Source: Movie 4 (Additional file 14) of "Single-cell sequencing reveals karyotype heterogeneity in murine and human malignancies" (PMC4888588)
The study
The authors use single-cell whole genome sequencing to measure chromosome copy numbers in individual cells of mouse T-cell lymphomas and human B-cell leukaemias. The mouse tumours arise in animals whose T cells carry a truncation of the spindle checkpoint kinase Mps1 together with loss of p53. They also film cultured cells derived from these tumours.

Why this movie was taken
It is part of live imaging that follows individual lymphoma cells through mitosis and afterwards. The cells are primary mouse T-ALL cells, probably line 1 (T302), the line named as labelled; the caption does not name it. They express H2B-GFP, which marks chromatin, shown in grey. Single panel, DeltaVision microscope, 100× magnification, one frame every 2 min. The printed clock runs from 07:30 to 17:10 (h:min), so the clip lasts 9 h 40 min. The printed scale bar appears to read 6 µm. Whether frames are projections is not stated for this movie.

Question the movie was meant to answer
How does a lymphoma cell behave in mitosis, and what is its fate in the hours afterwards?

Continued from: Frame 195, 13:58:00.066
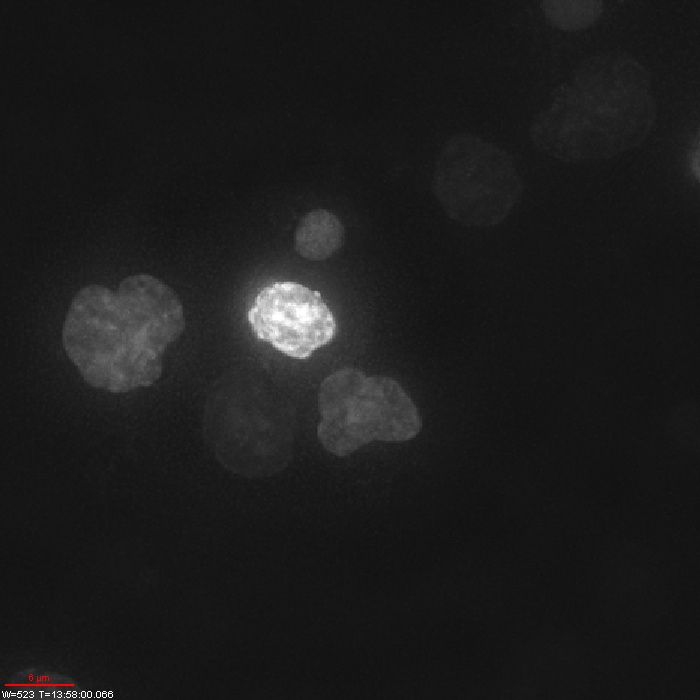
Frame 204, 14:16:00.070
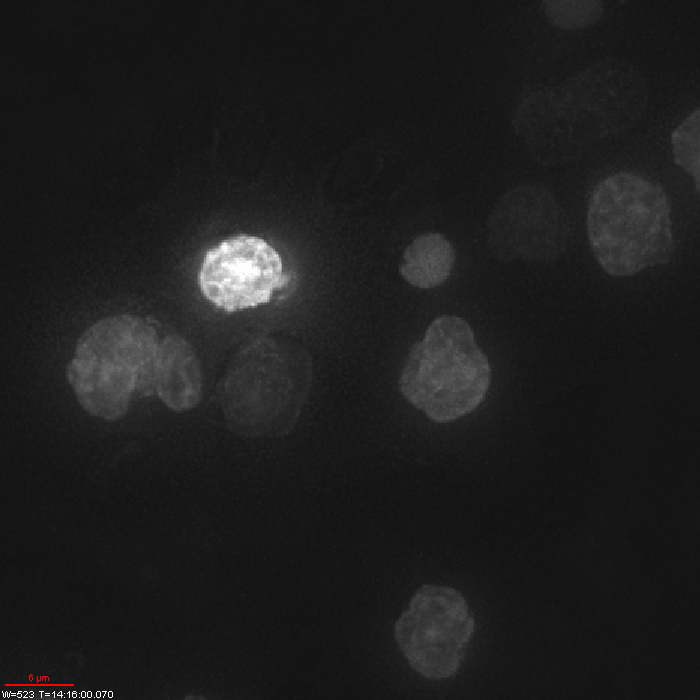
The misdivided cell's two unequal nuclei are still separate nearly four hours after mitotic exit, which settles the fusion doubt I raised at 13:52–13:58. The smaller one regained its own contour by 14:02–14:04, overlapped its partner again as the pair lengthened and then broadened, and by 14:16 stands beside it as an oval with a bright rim across a deep cleft. Its darker interior may be a nucleolus excluding H2B. Neither nucleus is condensing, so this remains surviving interphase, probably with cytoskeletal forces moving both nuclei, in one cytoplasm or two attached cells.

The strongly expressing nucleus folded at 14:06, then looked small, coarse, dim and clefted at 14:10, was only a blur at 14:12, and was still small and coarse at 14:14. By 14:16 it was full-sized and bright again. Such a complete disappearance and return within six minutes is better explained by the cell climbing out of the focal range, probably onto its neighbours, than by condensation. It also moved about 7 µm, and now has a frayed tuft at one edge, perhaps a trailing chromatin fold or a motion effect. The compact nucleus moved the opposite way, intact and notched, while the dim cell barely moved; independent crawling of the strongly expressing cell fits better than shared flow.

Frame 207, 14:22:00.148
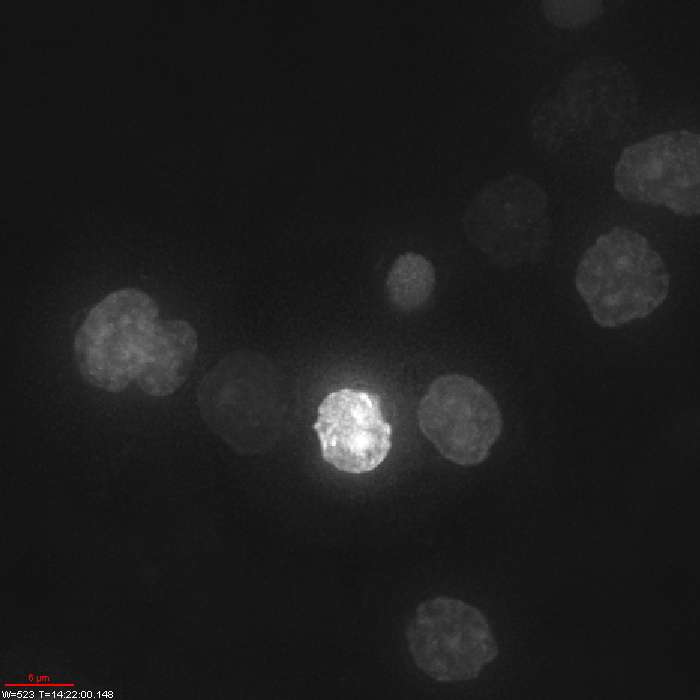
The misdivided cell's two nuclei have slid back over each other, and both remain in interphase nearly four hours after mitotic exit. The smaller nucleus lost its free-standing oval outline by 14:18, as it became a lobe overlapping its partner, and was most deeply overlapped at 14:20. By 14:22 notches again mark the join and the smaller nucleus looks lobed. This repeats the earlier coming and going, so it is probably more cytoskeletal rearrangement rather than fusion. The mottled chromatin gives no sign of collapse.

The strongly expressing cell moved about 17 µm in six minutes, roughly half of it in the last two, passing the dim cell and stopping beside another neighbour. Its frayed tuft was gone by 14:18, so the tuft was a passing fold or motion effect, not a lasting fragment. The nucleus then became oval, coarsely stranded and finally compact with small side bumps, without resolved chromosomes. The dim and compact cells moved only about 2 µm, so active crawling still fits better than shared flow.

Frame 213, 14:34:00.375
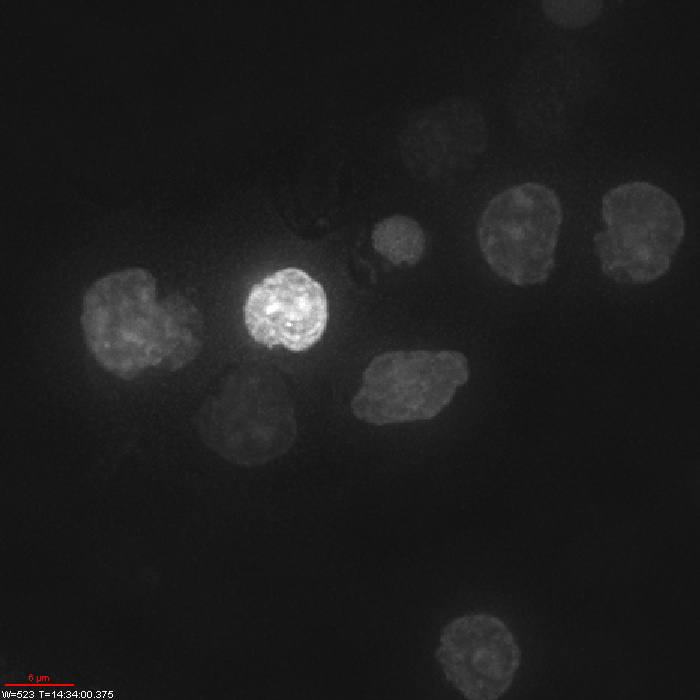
The misdivided cell's two nuclei are still surviving as a mobile interphase pair about four hours after mitotic exit, without stable fusion. The smaller one grew ragged and sank over its partner by 14:28. It stood out again as a smooth lobe at 14:32, and is ragged but still set off by a cleft at 14:34. The roughness is therefore reversible, probably strain or envelope wrinkling rather than apoptosis.

The strongly expressing cell moved about 10 µm away, then roughly 17 µm back toward the pair between 14:26 and 14:28, fast but plausible for lymphocyte crawling. At 14:28–14:30 its nucleus looked small, dim and coarsely stranded, which could suggest prophase. It was round and full-sized again by 14:32, so mitotic entry is very unlikely; tight folding, or only part of the nucleus in focus, fits better.

The neighbour that lay beside it crawled too, its nucleus going from two-lobed to pointed, rounded and finally stretched. The dim and compact cells moved much less, again arguing against shared flow.

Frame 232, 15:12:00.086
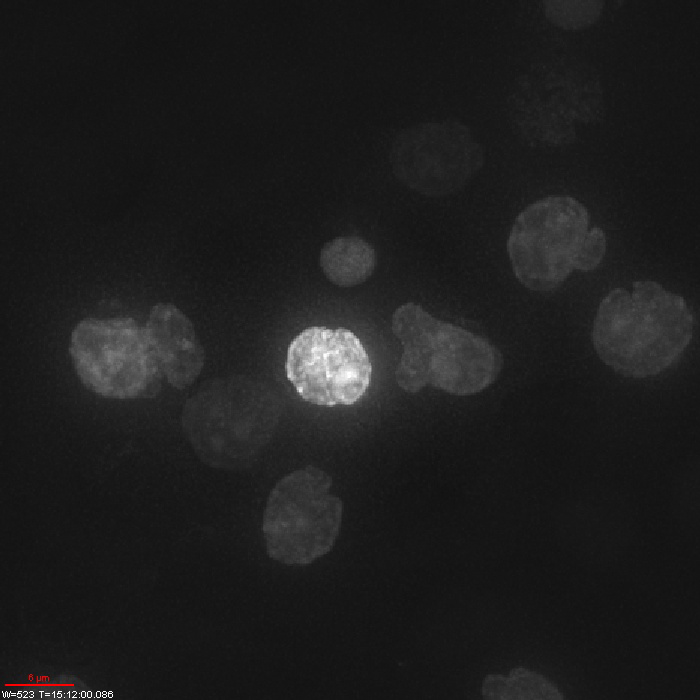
The misdivided cell's unequal nuclei are still separate, viable interphase bodies nearly five hours after mitotic exit. The smaller one regained a smooth contour by 14:40, overlapped its partner at 14:46, and joined it in a three-lobed profile at 15:00. By 15:12 it stands upright beside the larger nucleus across clefts, with a few bright spots that are probably chromocentres. The third lobe did not persist as a separate nucleus, so folding or overlap explains it better than new fragmentation. The shared or separate cytoplasm remains unresolved.

The strongly expressing cell probably crawled over or under the dim cell. Its bright nucleus was missing at 14:54–14:58, when curved bands crossed the dim one, then lay on the far side at 15:00 and was blurred over it again at 15:02–15:04. At 15:00 it was gap-filled and clefted, but was full and round again after returning about 16 µm by 15:06, so this was not mitosis.

Two neighbours' nuclei now carry constricted lobes, consistent with reversible squeezing, although a bud could also reflect an earlier segregation error. The compact nucleus is still intact, about 4.6 µm wide, but its H2B-GFP has faded to under half its starting level while the misdivided cell kept about three quarters. That fits an inert pyknotic corpse better than a living cell, since a corpse need not fragment.

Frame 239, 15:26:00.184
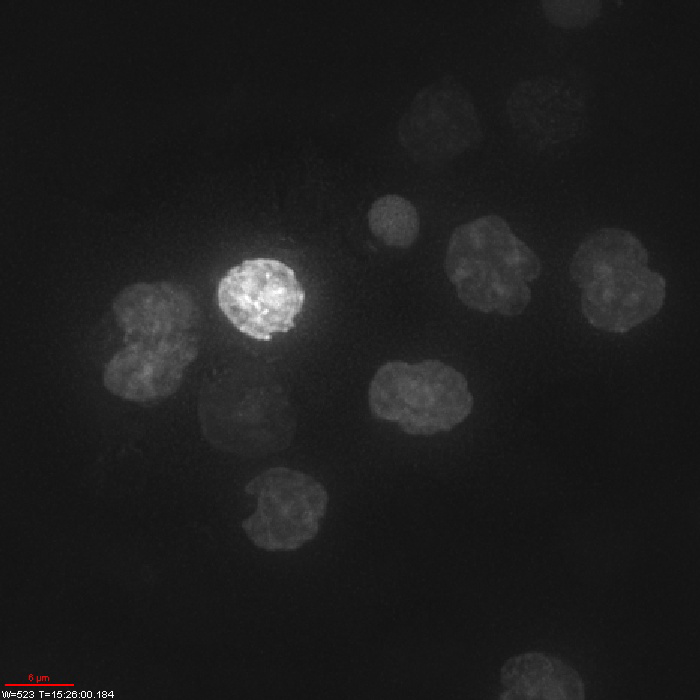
The misdivided cell's two nuclei remain separate and alive about five hours after mitotic exit, and they have pivoted from side by side to end to end. After overlapping at 15:14 and 15:18, they now meet at deep clefts, with mottled chromatin and no collapse. The halves look almost equal here, although the one facing away from the strongly expressing cell is brighter. Flattening, tilt or overlap probably changes their apparent size, so area in a single frame is an insecure measure of unequal chromatin; they were clearly unequal while they stood well apart at 10:38.

The strongly expressing cell crawled about 7 µm in the first two minutes, then lingered near the dim cell. At 15:18 its nucleus looked small and deeply clefted, but was round again by 15:22, so this was another passing fold or focus change, not mitosis.

The buds on two neighbours disappeared within minutes, and new notches formed elsewhere. This favours squeezing of soft nuclei over my segregation-error option. The compact nucleus moved about 5 µm and stayed intact.

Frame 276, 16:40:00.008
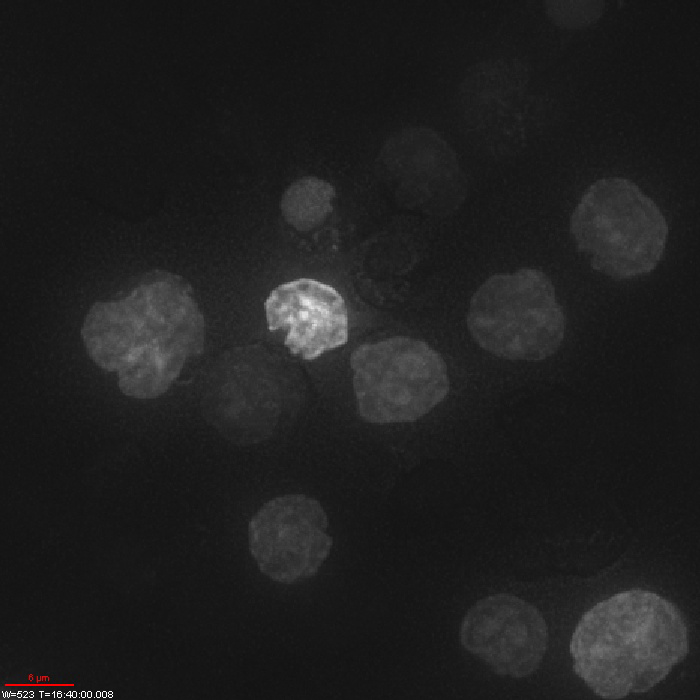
The misdivided cell remains alive in interphase more than six hours after mitotic exit, its chromatin mottled rather than collapsed. Its nuclei never settled: a deep cleft split the mass at 15:38, two lobes overlapped by 15:50, and at 16:14–16:30 a small body with its own rim, about 4–5 µm wide, projected away from the strongly expressing cell. Its size and separate contour make it most simply the smaller of the two nuclei. A second, smaller knob about 3–4 µm wide at 16:16 and 16:36 keeps open a third nuclear lobe left from a possible tripolar division, although folding of the larger nucleus is equally possible. By 16:40 they form a broad, lobed mass about 10–11 µm across. Neither fusion nor a second mitosis is seen.

The strongly expressing cell stayed within a few micrometres of its starting place. Its nucleus faded to a small striped patch at 16:22–16:26, probably as it left the focal range, then returned notched at 16:28–16:32. It was rounder at 16:38 and is clefted again at 16:40, with a continuous bright rim that argues against prophase.

The compact nucleus is intact but notched. Specks now beside it lie close to a faint, nearly unlabelled body, so they may be that cell's granules or debris rather than fragments of the compact nucleus.

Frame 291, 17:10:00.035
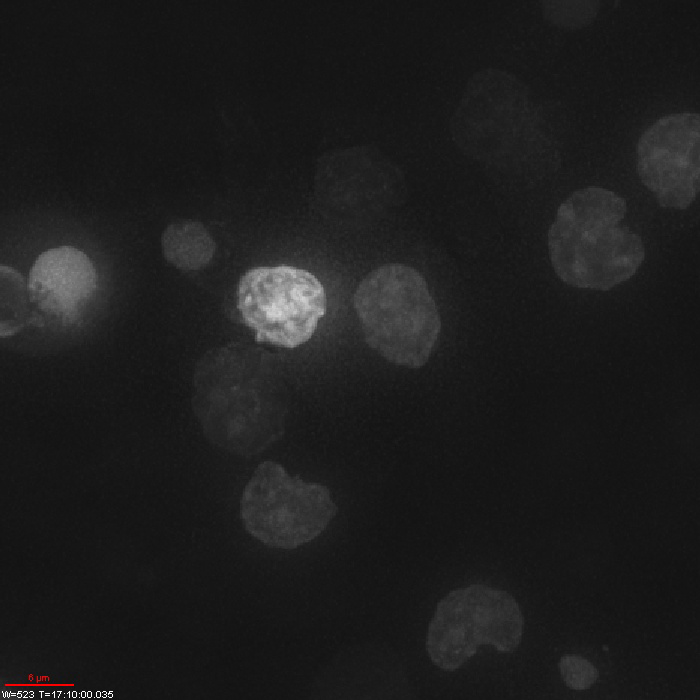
The misdivided cell is probably dying by apoptosis, about six and a half hours after it left mitosis. By 16:46 its nuclear mass had stretched out with side lobes, and by 16:50 it appeared as one large round nucleus, a separate small oval body and a chain of small, rimmed pieces. This may reveal more than two nuclear lobes, perhaps from multipolar chromosome sharing, although early apoptotic fragmentation could also produce them. From 16:54 to 16:58 the pieces drew together while their chromatin moved to the edge, leaving bright rims and crescents around darker centres. Rim condensation of this kind commonly precedes nuclear collapse in other apoptotic cells. Within the next two minutes it collapsed: by 17:00 a smooth, much brighter, nearly uniform body about 6 µm across lay in the same place, and at 17:10 it is pitted along one edge. Compaction without chromosomes fits pyknosis, and apoptosis can proceed without p53. A dim, ring-like body touched it from 17:00 and moved away with it, so it is probably another nuclear piece or remnant of the same cell, though a neighbour is not excluded.

Other nuclei, including the strongly expressing one, still fold in interphase, arguing against field-wide light damage. The compact nucleus is similarly uniform and has lost about two thirds of its H2B-GFP since 07:30 at nearly constant size, so it is probably an older corpse.

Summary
H2B-GFP follows the chromatin of a mouse T-lymphoma cell whose checkpoint kinase Mps1 is truncated and p53 lost. The cell was in interphase at 07:30, condensed its chromosomes by 08:06 and probably lost its nuclear envelope by 08:20. It then spent about two hours in mitosis. A rosette of radiating chromosomes at 09:08–09:52 was probably a ring or plate seen from a spindle pole, but no tight bipolar plate was seen edge-on. The delay suggests some checkpoint signalling remains, although slow spindle assembly or light damage could contribute. At 10:04–10:18 the chromatin bent into a V and then three groups, and by 10:22 two unequal masses separated, which became interphase nuclei by 10:38. The larger held about four times the smaller one's H2B-GFP. Tripolar anaphase with partial rejoining fits best; slippage remains possible.

For six hours the nuclei overlapped, separated and pivoted without lasting fusion, probably moved by the cytoskeleton. At 16:50 they spread into a large nucleus and several small bodies. At 16:54–16:58 the chromatin gathered into bright rims, and by 17:00 it had collapsed into a smooth, bright body about 6 µm across. Neighbours kept crawling in interphase.

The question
Partly answered. The cell entered mitosis, was delayed for about two hours, and left with chromatin in unequal bodies; 08:44 to 10:38 show this. The abnormal exit is clear, but its mechanism is not, because separating sister plates, spindle poles and cell membranes were not seen. The authors label another clip of this same mitosis tetraploidisation, and the nuclei's lasting closeness fits one binucleate cell, though this film alone does not prove it. Chromosome numbers cannot be read from these images.

The progeny survived in interphase for about six hours, as at 11:50, 13:26 and 14:22, and did not divide again. The probable fate is apoptotic death: rim condensation, then collapse within about two minutes, left a pitted, nearly uniform body at 17:10. Death lacks a specific marker. The dim ring-like body that moved with it is probably a remnant of the same cell. One cell cannot show how common this outcome is.

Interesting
1. The misdivided cell died late, after hours with normal-looking chromatin. Delayed, p53-independent apoptosis could remove some cells with grossly abnormal chromosome sets. Confidence is fairly high for death, low for its cause. A caspase reporter with a membrane dye, plus caspase inhibition and lower light doses, would test it.

2. Neighbouring nuclei fold, lobe and round up within minutes as cells move, without entering mitosis. Soft envelopes, perhaps low in lamin A, could ease migration, so one lobed image is poor evidence of missegregation. Some of the strongly expressing nucleus's small, coarse appearances were probably departures from the focal range. Confidence is high for reversible shape change, low for the lamin explanation. Lamin staining, lamin A expression and actomyosin inhibitors would test it.

3. A compact, uniform nucleus about 4.5 µm wide stayed intact while changing position, yet lost about two thirds of its H2B-GFP, when the misdivided cell had lost only about a quarter. Bleaching without new histone would fit a persistent pyknotic corpse carried passively; a small living cell is less likely. Confidence is moderate. Annexin V, a viability dye and brightfield imaging of its membrane would distinguish them.

